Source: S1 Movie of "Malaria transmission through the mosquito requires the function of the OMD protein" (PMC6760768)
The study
The authors examine a protein conserved in the Plasmodium genus, PBANKA_0407300, in the rodent malaria parasite Plasmodium berghei. They delete or GFP-tag its gene and compare the parasites with wild type in blood and mosquito stages, including the ookinete, the form that develops from the zygote in the mosquito midgut.

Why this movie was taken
It is the wild-type control for live imaging of ookinetes; a companion movie shows a knock-out line. A 20-hour in vitro ookinete culture was mixed 1:1 with Matrigel on a glass slide and filmed on a Zeiss Axiovert 200 microscope. There is one greyscale panel, apparently transmitted light, with no fluorescent marker described. The paper does not say which object in the field is the ookinete or identify the other cells. The printed clock runs from 00:00 to 08:15 (min:s) over 100 frames, so about 5 s per frame if evenly spaced. Scale bar 20 µm.

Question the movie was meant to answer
What does a wild-type ookinete do in Matrigel over these minutes, in position and in shape, and how fast does any change occur?

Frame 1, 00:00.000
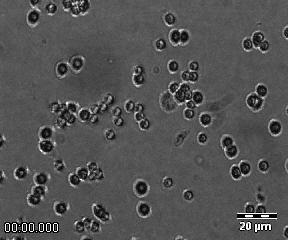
The system is a malaria ookinete, the motile stage into which the *Plasmodium berghei* zygote develops. In the mosquito it must leave the blood meal and cross the midgut wall before becoming an oocyst. The best candidate here is the slender, tapered cell lying alone below the central cluster of cells: it is roughly 10 µm long and 3 µm wide, as expected for a mature ookinete, with granular contents that may include pigment. The many rounded cells, about 5 µm across, are probably mouse red cells carried over from the culture. The larger, pale granular cell beside the cluster could be a leukocyte, but nothing here identifies it.

In other work, ookinetes glide without cilia or crawling protrusions. Apical micronemes secrete adhesins such as CTRP, and actomyosin beneath the plasma membrane drives them rearward, pushing the cell forward while its microtubule-supported pellicle keeps it elongated. Matrigel, rich in laminin and collagen, gives the parasite a matrix to grip.

This wild-type control asks whether the machinery produces displacement, turning or bending, and how fast. The candidate already has its elongated, polarised form, but one frame cannot show whether its motor is engaged or which end leads. The faint elongated shadow beyond the cluster could be another cell out of focus, possibly a second ookinete.

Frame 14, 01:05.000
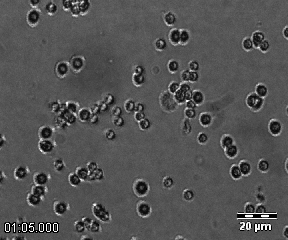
The ookinete's motor is engaged: the slender candidate glides tip-first toward the central cluster, covering roughly 6 µm in 65 s, or about 5–6 µm/min. Progress is slower in the first half-minute and faster afterwards. Neighbouring cells stay almost still, so drift cannot explain the movement, which strongly supports the cell's identity as an ookinete. The end nearest the cluster leads and is probably apical, where adhesins are secreted before myosin drives them rearward.

The parasite also steers, swinging its long axis by some 30–40° and curving slightly on the way. Its outline then looks shorter, about 8 µm; tilting or rolling in the gel is likelier than true contraction, since ookinetes elsewhere follow corkscrew paths. By the end its tip meets the lowest rounded cell of the cluster, which has shifted by well under a micrometre, perhaps nudged.

The faint elongated shadow has not travelled, so nothing yet supports a second gliding ookinete.

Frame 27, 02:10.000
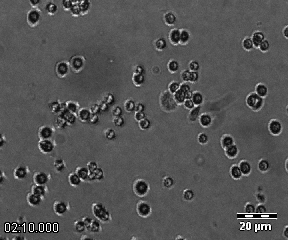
The ookinete reaches the cluster, and the rounded cell at its tip is lost, probably by bursting. At 01:10 that cell fades where it lies to a faint patch, and by 01:15 even this has gone. It is not seen to slide away, and the neighbour it lay against only flattens for about 10 s without gaining a second outline, so stacking onto that neighbour is unlikely. A red cell loses its contrast when haemoglobin escapes, so lysis fits best, though a sudden slip out of focus cannot be excluded. The timing suggests that contact caused it; whether by force or secreted products is unknown.

The parasite advances about 8 µm in 65 s (7–8 µm/min), fastest between about 01:20 and 01:50. It bends into a comma, swings its front some 50° aside by 01:40, then swings partly back, sliding its narrow tip between the cluster and the neighbouring large round cell. As it wedges in, both cells flanking its path move roughly 0.5 µm backward, against its direction of travel, and the cluster cell beside it is pushed sideways by nearly a micrometre. The backward shift is what rearward traction on a gripped surface would produce, though gel deformation could contribute.

Its outline lengthens again to about 9–10 µm by 01:30, favouring tilt or rolling over lasting contraction. The faint shadow stays put.

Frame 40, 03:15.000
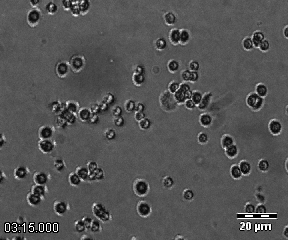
The ookinete glides through the gap and around the outer cell of the cluster without stalling, so its motor keeps working in close contact with other cells. The same end leads throughout, and the parasite covers about 8 µm in 65 s (7–8 µm/min), at a fairly even pace. It now lies along that cell's far flank with its tip pointing into open gel.

Steering accompanies this advance: by 02:30 the front swings some 20° away from the cluster, then curves partly back as it follows the cell's contour. Deflection by the obstacle, combined with the parasite's own curved shape, probably explains this path. The cells it touches yield and partly recover. The outer cell, at first about 0.6 µm back against the parasite's direction, returns roughly halfway and is eased slightly sideways, while the cluster cell on the other side of the gap regains most of its place. The gel therefore seems to hold these cells elastically, and the parasite goes around them.

Its length stays near 9–10 µm while it becomes a darker, more granular crescent, again suggesting bending and rolling rather than contraction. The faint shadow remains still even as the parasite comes alongside it.

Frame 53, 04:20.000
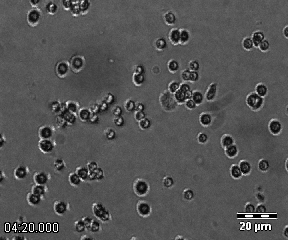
The ookinete leaves the cluster and glides back into cell-free gel, so its motor again works without a neighbouring cell to push against and Matrigel alone probably gives enough grip. The same end leads, but the parasite covers only about 5 µm in 65 s (roughly 5 µm/min), slower than during its passage around the cluster. Fewer productive adhesions could explain this, as could movement partly out of the focal plane. The outer cell, pressed aside by about 0.3 µm while the parasite lay against it, springs back between about 04:00 and 04:20 as a gap of about 2 µm opens behind the parasite. The gel thus holds that cell elastically, and any attachment to the parasite releases without carrying the cell away.

Steering continues without an obstacle. By 03:35 the narrow front bends and the body swings some 10–20° away from the cluster, then after about 04:00 it turns back by 20° or so. The sinuous crescent becomes a smoother, straighter spindle, still about 9 µm long, which fits a flexible pellicle rolling and unbending as it advances. The faint shadow remains still.

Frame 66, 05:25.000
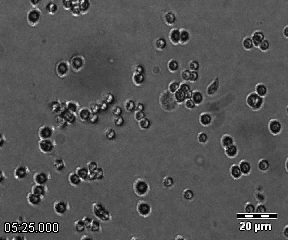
The ookinete keeps gliding through open gel with the same narrow end leading, but its progress falls to about 3 µm in 65 s (roughly 2.5–3 µm/min), about half its previous rate. It covers some 2 µm by 04:50, then creeps at about 1.5 µm/min. The motor may be engaging fewer adhesins bound to the matrix, or the gel may resist more here; travel in depth would also hide some movement.

The cell still turns and changes shape as it slows. Until about 04:40 its body swings some 15° toward the cluster side and looks blunter, about 8 µm long, while its front hooks the other way. The body then follows the hook, turning about 10° by 04:50 and some 20–25° by 05:15, and regains about 9 µm as a teardrop with a narrow, slightly bent front. The front therefore seems to bend first and the body to follow, probably as new adhesions form off-axis, although rolling of a curved cell could look similar. Surrounding cells and the faint shadow stay put.

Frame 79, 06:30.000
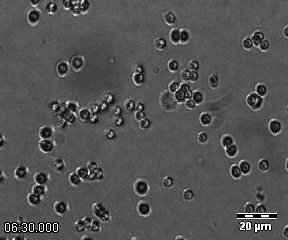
The ookinete is probably now tilting its long axis out of the focal plane, so that part of its gliding goes into depth. Until about 06:00 its outline stays near 9 µm while the body swings some 30°, from oblique to the path to nearly in line with it. Then the outline shortens to roughly 6–7 µm by 06:30, mainly because the rear keeps closing up while the visible front gains almost nothing.

True contraction could look the same, but the pellicle and its subpellicular microtubules make that less likely, and earlier shortenings reversed. The interior also changes, with dark clumps beside a paler patch, as expected if the cell rolls and presents its pigment and other contents from another side.

The body's centre moves about 3 µm in 65 s (roughly 2.5–3 µm/min), as slowly as before. Motion in depth would hide some travel, so this need not mean a weaker motor. Neighbouring cells stay fixed, so the parasite is still moving itself.

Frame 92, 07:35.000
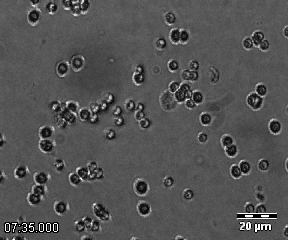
The ookinete regains its length and takes on a clear crescent form, which strengthens the view that it had tilted in the gel rather than contracted. Its outline extends from about 7 to 8.5–9 µm as the front advances further than the rear. The body first points obliquely away from the cluster, then swings back some 20–30° by 07:35, with its front curving toward the cluster side. An inherently curved cell rolling as it glides would produce this, although active bending remains possible.

Net progress stays slow, about 3 µm in 65 s, but comes in steps: roughly 1 µm by 06:50, under 0.5 µm until about 07:15, then more than 1 µm in the last 20 s (about 3–4 µm/min). Adhesions probably engage, stall and release in turn, though movement in depth could mimic the pause. The cell also grows paler, first at its front and then along its body, while neighbouring red cells keep their contrast and their places. The parasite itself, rather than the focus, has therefore probably changed depth or orientation, which supports gliding partly out of the plane.

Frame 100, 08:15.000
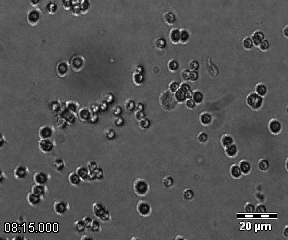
The ookinete comes out of its slow phase and glides on through open gel, so the earlier creeping was not a lasting failure of its motor. It advances at about 3–4 µm/min until 07:50, then covers 3–4 µm in 25 s (roughly 8 µm/min), similar to its pace beside the cluster. This fits adhesions that stall and then release, with actomyosin moving the cell once grip is productive. The parasite also goes on fading while neighbouring cells keep their contrast, so it is probably still moving away from the focal plane, and its true speed may be higher.

The front leads the turn, and the long axis swings some 25° in all, about half of it before 07:50, toward the side to which the crescent was already curved. As the parasite speeds up, it unbends into a slender spindle of about 9 µm with a narrow, bent tip, consistent with a flexible curved cell rolling as it glides. Neighbouring cells stay put.

Over 8 min 15 s, this wild-type parasite travels roughly 40 µm, averaging 5 µm/min, with the same end leading and repeated reversible shape changes.

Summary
An ookinete moves by gliding. In other work, adhesins secreted at its apical end grip the surroundings, and actomyosin beneath the membrane drives them rearward, so the cell advances while its pellicle and microtubules keep it elongated. The fit here is inferred, as no molecule is labelled.

The single slender cell, about 9–10 µm long, glides for most of the movie while distant cells stay still. It reaches the central cluster by 01:05 at 5–6 µm/min; the rounded cell at its tip fades in place at 01:10 and is gone by 01:15. It then squeezes between cells and rounds the outer one at 7–8 µm/min until 03:15, shifting the cells it touches by under a micrometre before they largely recover. In open gel it slows to about 5 µm/min by 04:20 and to 2.5–3 µm/min by 05:25, with pauses. Its outline shortens to 6–7 µm at 06:30, probably by tilting, and recovers by 07:35. From about 07:50 it speeds up to roughly 8 µm/min. The same end leads, and the front often bends before the body turns.

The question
This wild-type ookinete glides persistently and tip-first. It ends about 38 µm from its start after 8 min 15 s, along a path of roughly 40 µm, averaging about 5 µm/min and ranging from about 1 µm/min to brief peaks of 9–10 µm/min near 01:40. Other work in Matrigel reports wild-type averages of about 7 µm/min (PMC3402405) and about 10 µm/min when tracked in 3D (PMC4286792), so this one is on the slow side, partly perhaps because motion in depth is not counted. Its shape alternates between spindle, crescent, teardrop and short oval over tens of seconds, reversibly. In the companion knock-out movie an ookinete also changes shape but stays within about 3 µm, so shape change alone does not amount to gliding.

The movie answers clearly for position and speed in the plane: compare 00:00, 02:10, 04:20, 06:30 and 08:15. It answers only partly for shape, because bending, rolling and tilting cannot be separated in one focal plane (06:30 against 08:15). Helical gliding of a corkscrew-shaped cell, known from other work (PMC4286792), would produce much of what is seen. One parasite, identified by form and motility, cannot represent all wild-type ookinetes.

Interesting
1. The cell touched at 01:05 loses its contrast within 5–10 s and never returns, while the roughly sixty other cells measured persist. It probably lysed on contact; a slip out of focus is possible. I am confident of the loss and its timing, less so of the mechanism. Ookinetes need perforin-like proteins to cross midgut cells (PMC6089593), but whether these can burst a red cell here is a guess. Red cells with labelled membrane and a soluble dye, imaged in z-stacks beside wild-type and perforin-mutant ookinetes, would tell.

2. The two cells flanking the gap shift about 0.5 µm backward as the parasite pushes between them (about 01:40–02:20), then partly return. This may be rearward traction passed to gripped neighbours, or squeezed gel; confidence in the shift is fair, in the cause low. Traction beads in the gel, with and without adhesin mutants, would test it.

3. The front often bends before the body swings, and the crescent repeatedly straightens. This may be steering by off-axis adhesion, or a rigid curved cell rolling on a corkscrew path. I am fairly sure of the shape changes, unsure of the cause. Fast 3D imaging with labelled microtubules would separate these.

